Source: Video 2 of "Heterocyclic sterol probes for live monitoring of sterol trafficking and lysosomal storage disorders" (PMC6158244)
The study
The authors make fluorescent probes from pyridine-bearing steroids joined to dyes, meant to recognise cholesterol, and test how they bind sterols, enter cultured cells and distribute there over time. One probe, FP-5, carries a green BODIPY dye.

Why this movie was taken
It is the second of three time-lapse movies of FP-5 in living, untreated U-2 OS cells (human osteosarcoma line). Cells received a 2 min pulse of FP-5 (0.5 µM) complexed with the carrier methyl-β-cyclodextrin, then were washed. Single panel, wide-field microscopy, 60× objective. The only signal is FP-5 fluorescence, shown in grey: brighter means more probe signal. There is no separate organelle marker. One frame every 10 s; the printed clock runs from 05:00 to 10:00 min. The legend calls this 5-10 min after the pulse; whether zero is the start or end of the pulse is not stated. Scale bar 10 µm. Yellow arrows in some frames were added by the authors.

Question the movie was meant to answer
Where is the FP-5 signal in the cells during this interval, and does its distribution change?

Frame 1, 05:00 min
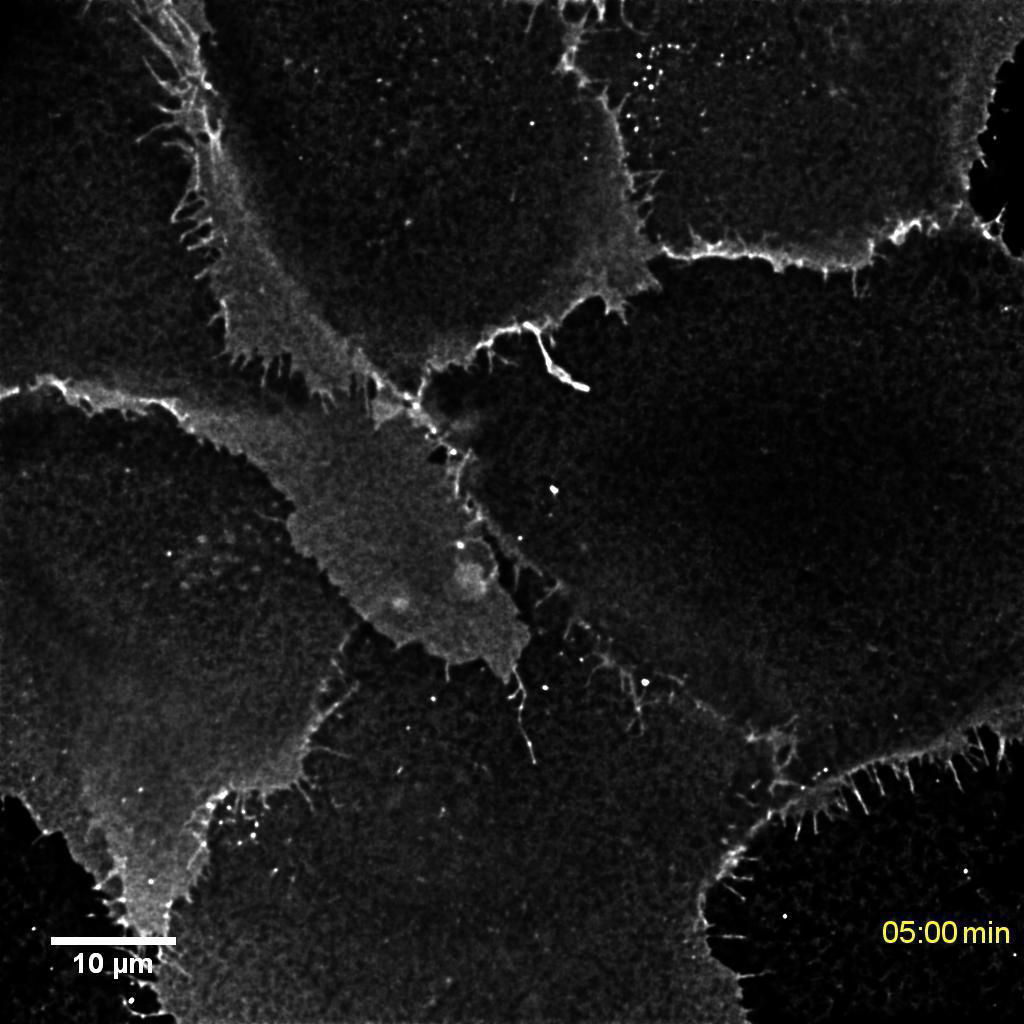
These U-2 OS cells are handling a sterol-based lipid that has just been loaded into their surface. Methyl-β-cyclodextrin carries hydrophobic sterols through water and hands them to the outer leaflet of the plasma membrane, the membrane that holds roughly 60-80% of a mammalian cell's cholesterol [PMC6905856]. From there, in other work, sterols move inward by endocytosis, and also without vesicles, on transfer proteins, toward recycling endosomes, the ER and lipid droplets. The movie asks whether FP-5, a positively charged probe [PMC9012876], stays at the surface or begins that journey; the signal reports the probe, not cholesterol itself.

At 05:00 FP-5 is still mainly in the plasma membrane. It outlines cell borders and the fine filopodia or retraction fibres projecting from them, and lies as a diffuse haze over the flat cell bodies. Edges, and the lamellae that seem to overlap neighbours, probably look brighter because more membrane is stacked in the light path, not because sterol is enriched there. No nuclear envelope, ER network or bright perinuclear compartment stands out.

A few bright puncta and a faint cluster of spots inside the lower-left cell may be early endosomes. Dots just beyond that cell's fibres could instead be filopodial tips or membrane left on the neighbour; without an organelle marker, and from one frame, I cannot tell.

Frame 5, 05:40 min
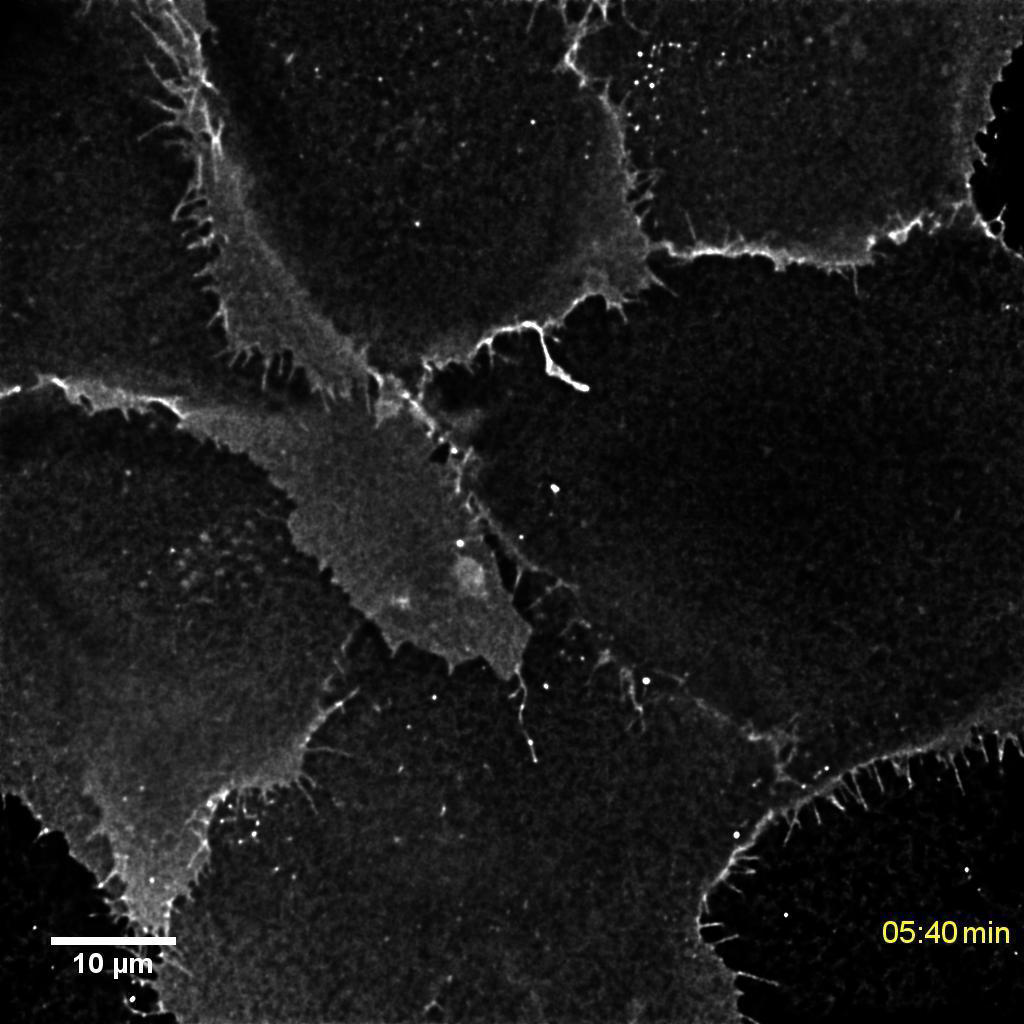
The cells still hold most of FP-5 in the plasma membrane, and over these 40 s there is no wholesale shift inward: borders, fibres and surface haze keep the same pattern, and no ER or nuclear envelope emerges. Any probe entering by a diffuse, non-vesicular route would be hard to see against that haze.

The clearest activity is inside the lower-left cell, where the faint clustered spots rearrange from frame to frame and stand out slightly better by 05:40. Such movement suits small endosomes carrying membrane-derived probe, although spots passing through focus could also make the cluster look fuller. A bright punctum also appears abruptly beside the curved edge of the lower cell at 05:20 and then stays in place; a particle or membrane fragment settling there fits that as well as a new endocytic vesicle does.

By contrast, the dots beyond the lower-left cell's fibres keep their arrangement throughout. That favours anchored membrane remnants or filopodial tips over freely moving endosomes, but does not exclude tethered vesicles.

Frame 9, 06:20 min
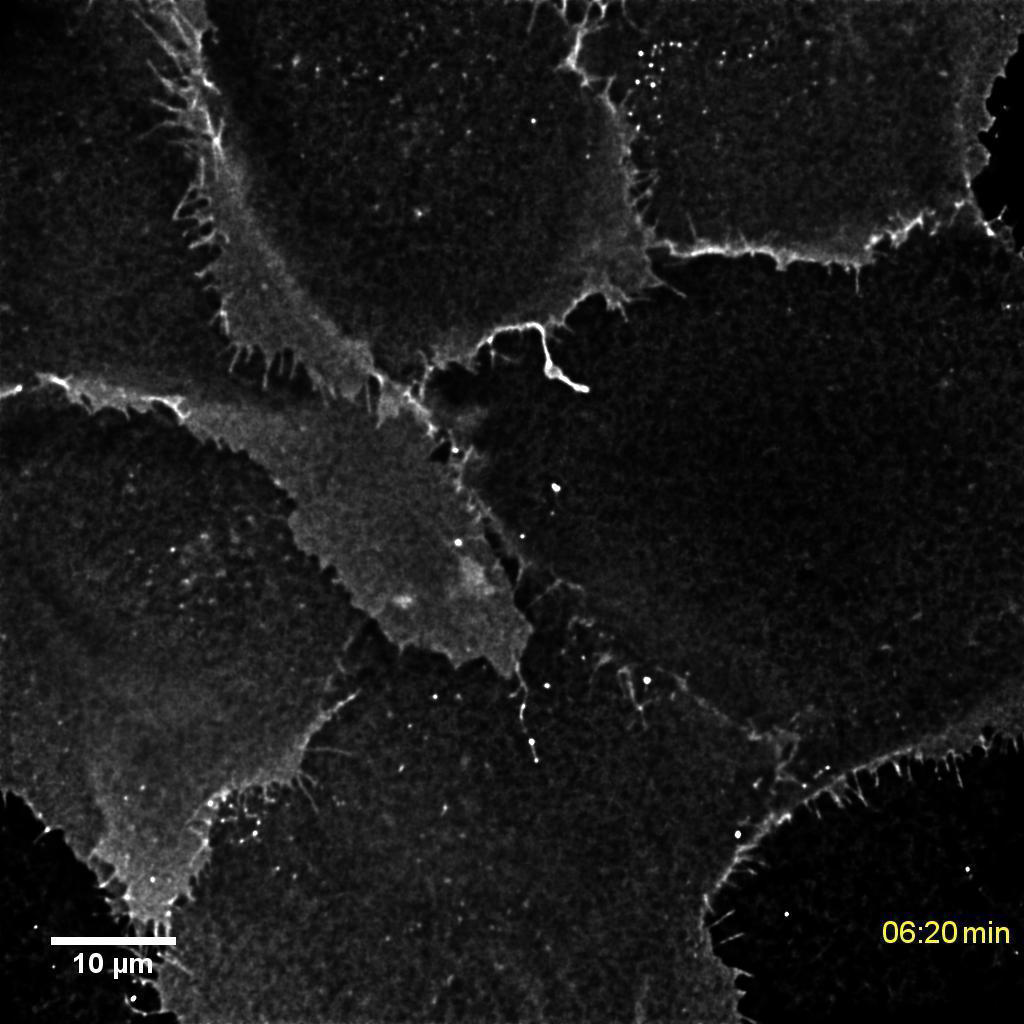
The cells are beginning to hold more FP-5 inside, while the plasma membrane still has most of it. In the lower-left cell the clustered puncta keep shifting, stand out as sharper spots, and are somewhat more numerous than at 05:00. In the lower cell the interior haze has risen by about a fifth since 05:00 and small specks begin to show, while borders between cells have not brightened. The dots beyond the lower-left cell's fibres stay equally bright, so a focus change does not easily explain this. The upper-middle cell's few spots move but have not clearly increased, so uptake is uneven between cells.

The surface itself is being remodelled. The narrow end of the lower-left cell draws back slightly and broadens, with thin fibres spanning the space it vacates, probably retraction fibres held by old adhesions as the cortex contracts. In the elongated central cell or lamella, the larger of two bright patches loses its compact, round outline by 06:20 without dimming much, perhaps a ruffle or membrane fold changing shape.

The stationary dots beyond the lower-left cell's border appear partly joined by fine threads, further favouring membrane remnants over endosomes.

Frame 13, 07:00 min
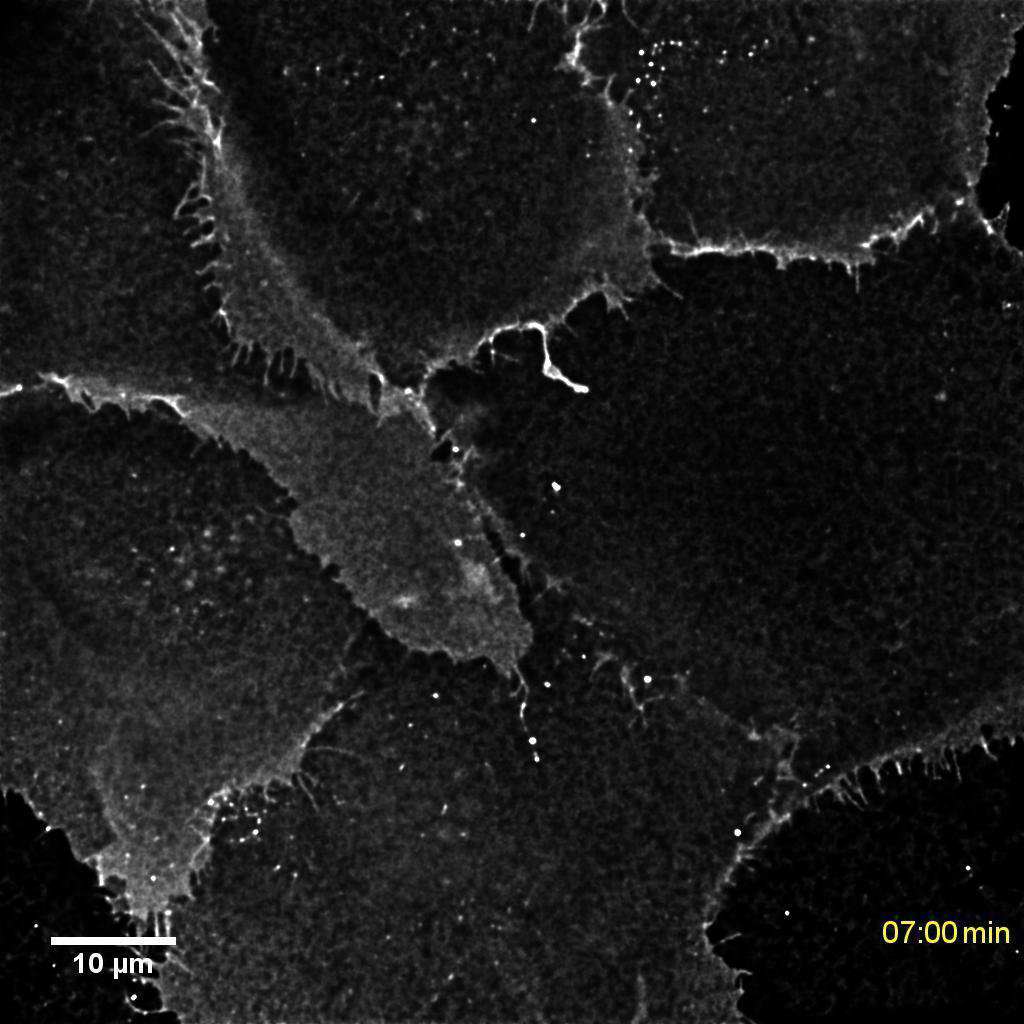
The cells keep FP-5 mainly in the plasma membrane, but the internal pool goes on growing slowly. In the lower-left cell, the clustered puncta change position and brightness from frame to frame without gathering into one perinuclear compartment. That suits small endosomes making short, back-and-forth movements, though some flicker is probably spots crossing the focal plane. The puncta in the upper-middle cell also persist but do not clearly grow in number. The lower cell gains more small specks and a stronger interior haze, now some 40% above its level at 05:00, while the stationary dots outside the lower-left cell keep their brightness; so this is probably probe moving in rather than a focus change. No organised ER or nuclear envelope has emerged.

The lower-left cell goes on remodelling its narrow end. The margin draws back slightly further, leaving taut fibres attached beyond it, and a sharper line now bounds the brighter part of this end. That line is probably a membrane fold or the edge of an overlapping lamella, which would add signal without enriching sterol. The dots beyond its border hold their arrangement while the margin moves, as anchored remnants would. In the central cell, the loosened patch remains visible, so its membrane fold, if that is what it is, has not fully flattened.

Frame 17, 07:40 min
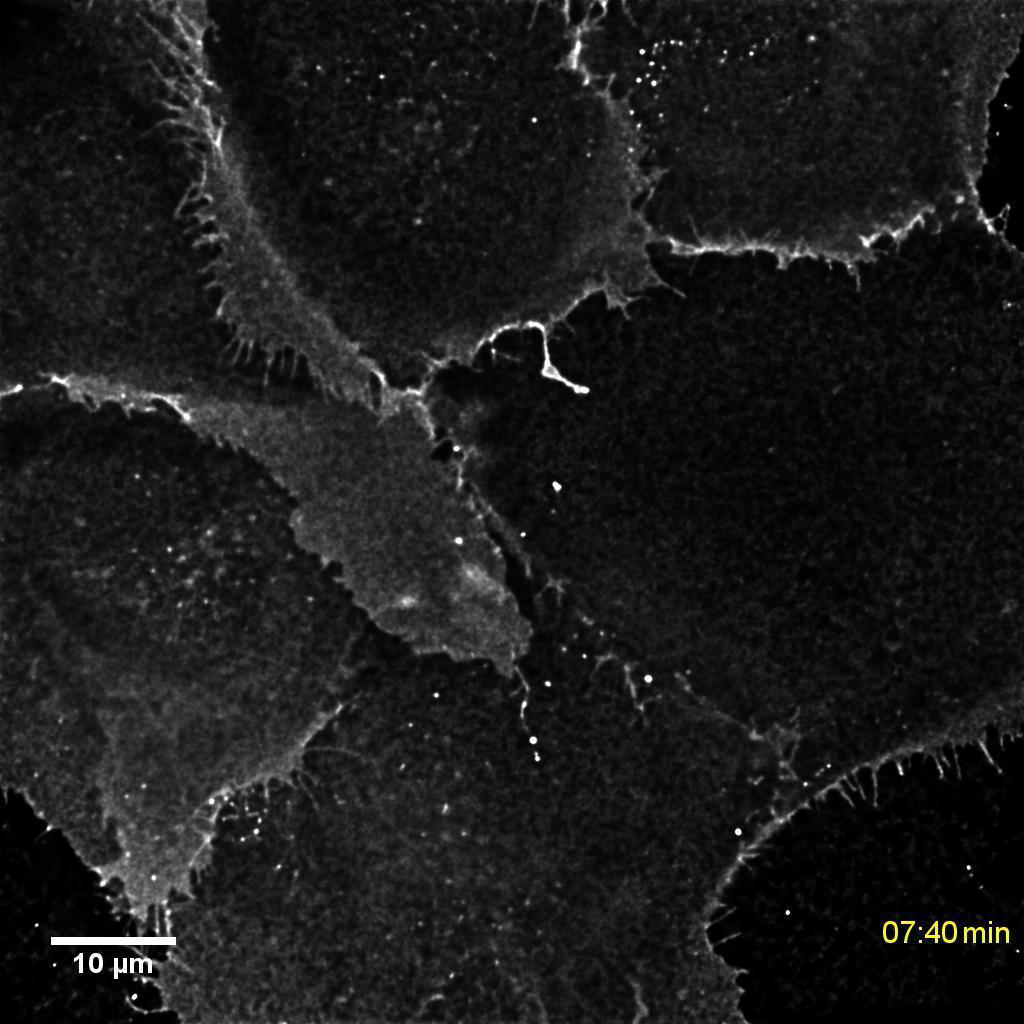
The cells are moving more FP-5 inside, though the plasma membrane still dominates. The upper-middle cell now shows clearly more puncta, about 18 where there were 11 at 07:00, and the lower-left cell's cluster keeps rearranging and slowly filling without forming a larger compartment. In the upper-middle cell one spot brightens around 07:20-07:30 and then dims somewhat in place, more like a vesicle crossing the focal plane than fresh uptake. The lower cell develops faint mottling, specks and the first streaks, the earliest sign of internal membranes other than puncta. The dots outside the lower-left cell are still as bright as at 05:00, and the large cell on the right gains no puncta, so refocusing is a poor explanation.

Surface remodelling continues beside this. The lower-left cell pulls in the outer shoulder of its narrow end, leaving a smaller anchored spike, while the fibres beyond the tip stay attached; probably the cortex contracts against adhesions that still hold. The line bounding the brighter end softens, as a relaxing fold or shifting overlap would. In the elongated central cell both bright patches sharpen around 07:30 and a fine curved ridge forms near its end, which fits an active ruffle that reshapes. The dots outside the border stay anchored.

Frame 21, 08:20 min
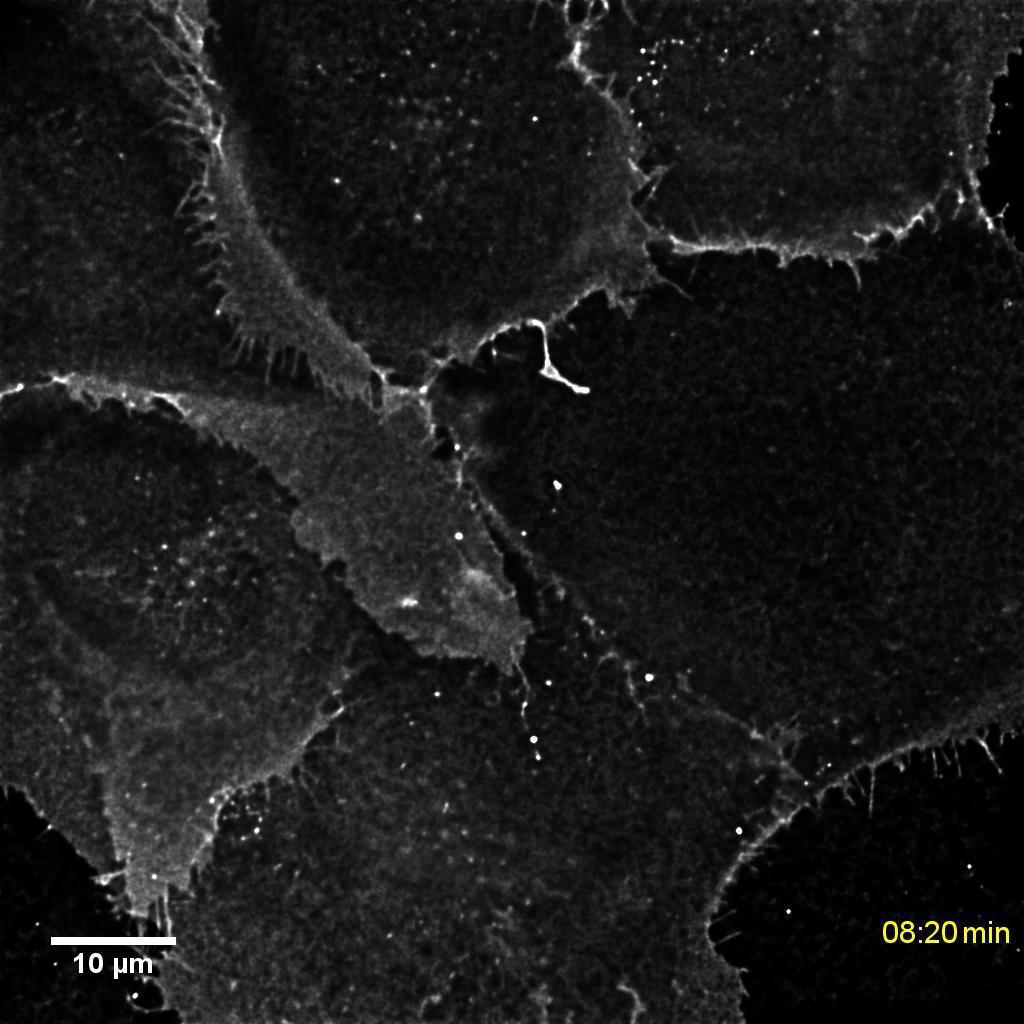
The cells are now putting FP-5 into internal membranes that are not simply puncta. In the lower-left cell a faint mottled band with small dark gaps begins to show between the punctate region and the narrow end from about 08:00, and a chain of short bright segments appears along its outer side. In the lower cell the streaks become more distinct, and a very faint arc shows in the upper-right cell. Such textures would suit ER or mitochondria taking up the probe, but folds of the surface remain possible here. Puncta in the upper-middle cell are more numerous than at 07:40. From 07:50 the dots outside the lower-left cell dim by roughly a fifth to a third, so the focal plane has probably moved slightly up into the cells and adds contrast to a change that had already begun.

The lower-left cell also reshapes its surface. The line bounding its brighter end sharpens again from 08:00 and can be traced further up the cell, so a shifting lamella edge or repeatedly forming fold fits better than a fold simply relaxing. A side spike remains attached where the narrow end draws in. Along the opposite margin, a small gap opens by 08:00 and persists, probably as membrane retracts between anchored fibres. The central cell's two patches brighten, as a ruffle stacking membrane would.

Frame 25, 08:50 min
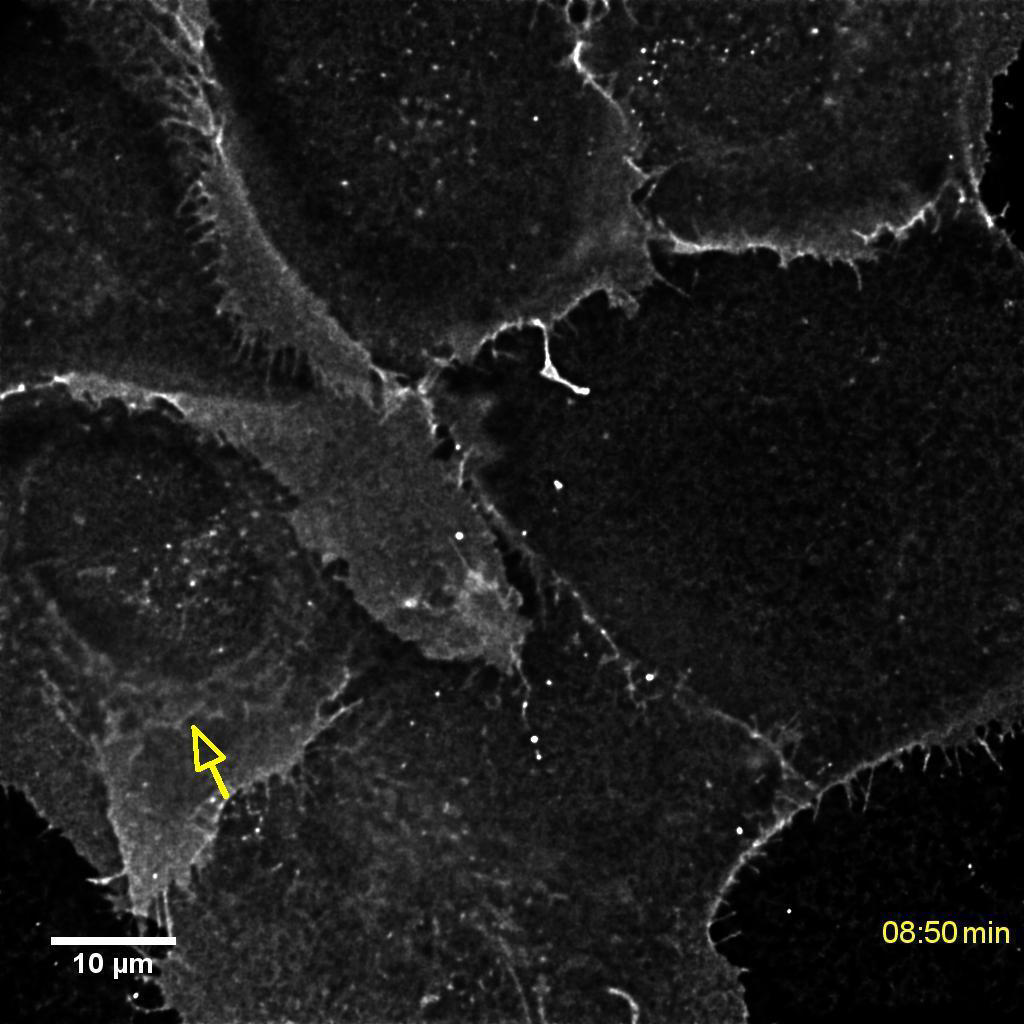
The lower-left cell now shows FP-5 in what is most likely an internal membrane network. Between its punctate region and its narrow end the mottled band becomes a broad, lacy arc by 08:40, where the authors place their arrow to mark signal emerging in the ER. By 08:50 short curved strands and small dark gaps can be told apart in it, and it follows the rim of a dark oval, probably the nucleus, while the smoother zone toward the narrow end lacks it. That position suits perinuclear ER, filled perhaps by transfer proteins rather than vesicles; a ruffle of the upper surface would not need to follow the nucleus. The upper-right cell shows a fainter arc of the same kind and the lower cell's streaks multiply, so this is not one cell's surface folding. Without a marker, mitochondria and tubular endosomes remain possible, and the outside dots are dimmer again, so a rising focal plane exaggerates the contrast.

The puncta still rearrange, with little gain in number over this interval. The surface remodels at the same time: the central cell's larger patch opens around a dark pocket edged by a ridge, as an active ruffle might, and fibres at the lower-left cell's side gap straighten, as if under tension.

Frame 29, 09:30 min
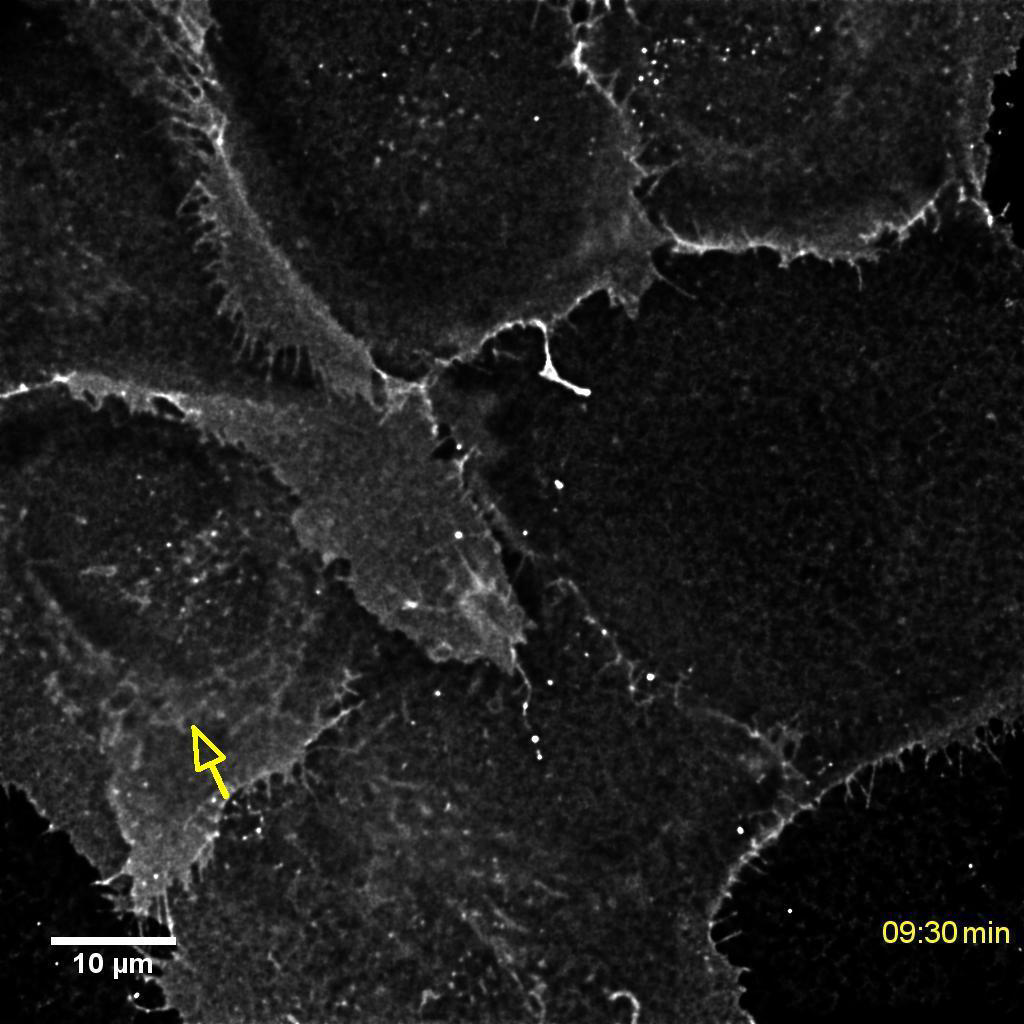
The lower-left cell's internal network fills in with FP-5. The arc around its dark oval keeps the same place from 08:50 to 09:30 and resolves into strands, small loops and short rods, the clearest of them where the line bounding the brighter end meets the arc. The apparent softening at 09:10 and sharpening afterwards affects detail across the whole field, so it is probably focus rather than membrane collapsing and re-forming. At 09:00 the dots outside the cell are nearly as bright as at the start, yet the arc and the lower cell's streaks are much clearer than at 07:40, so real labelling of internal membranes contributes, not focus alone. Fainter arcs and mottling also strengthen in the upper-right and upper-left cells. ER would explain the lacy arc; the separate rods look more like mitochondria, and both are possible for this probe.

More spots can now be told apart in the lower-left cell's cluster, though it still forms no single compartment. The narrow end draws in a little more with its fibres anchored, and the side spikes become shorter and more branched. Borders remain bright, so much of FP-5 is still at the surface. In the central cell a straight thread runs from a stationary bright dot to the enlarging patch, perhaps an anchored fibre under tension.

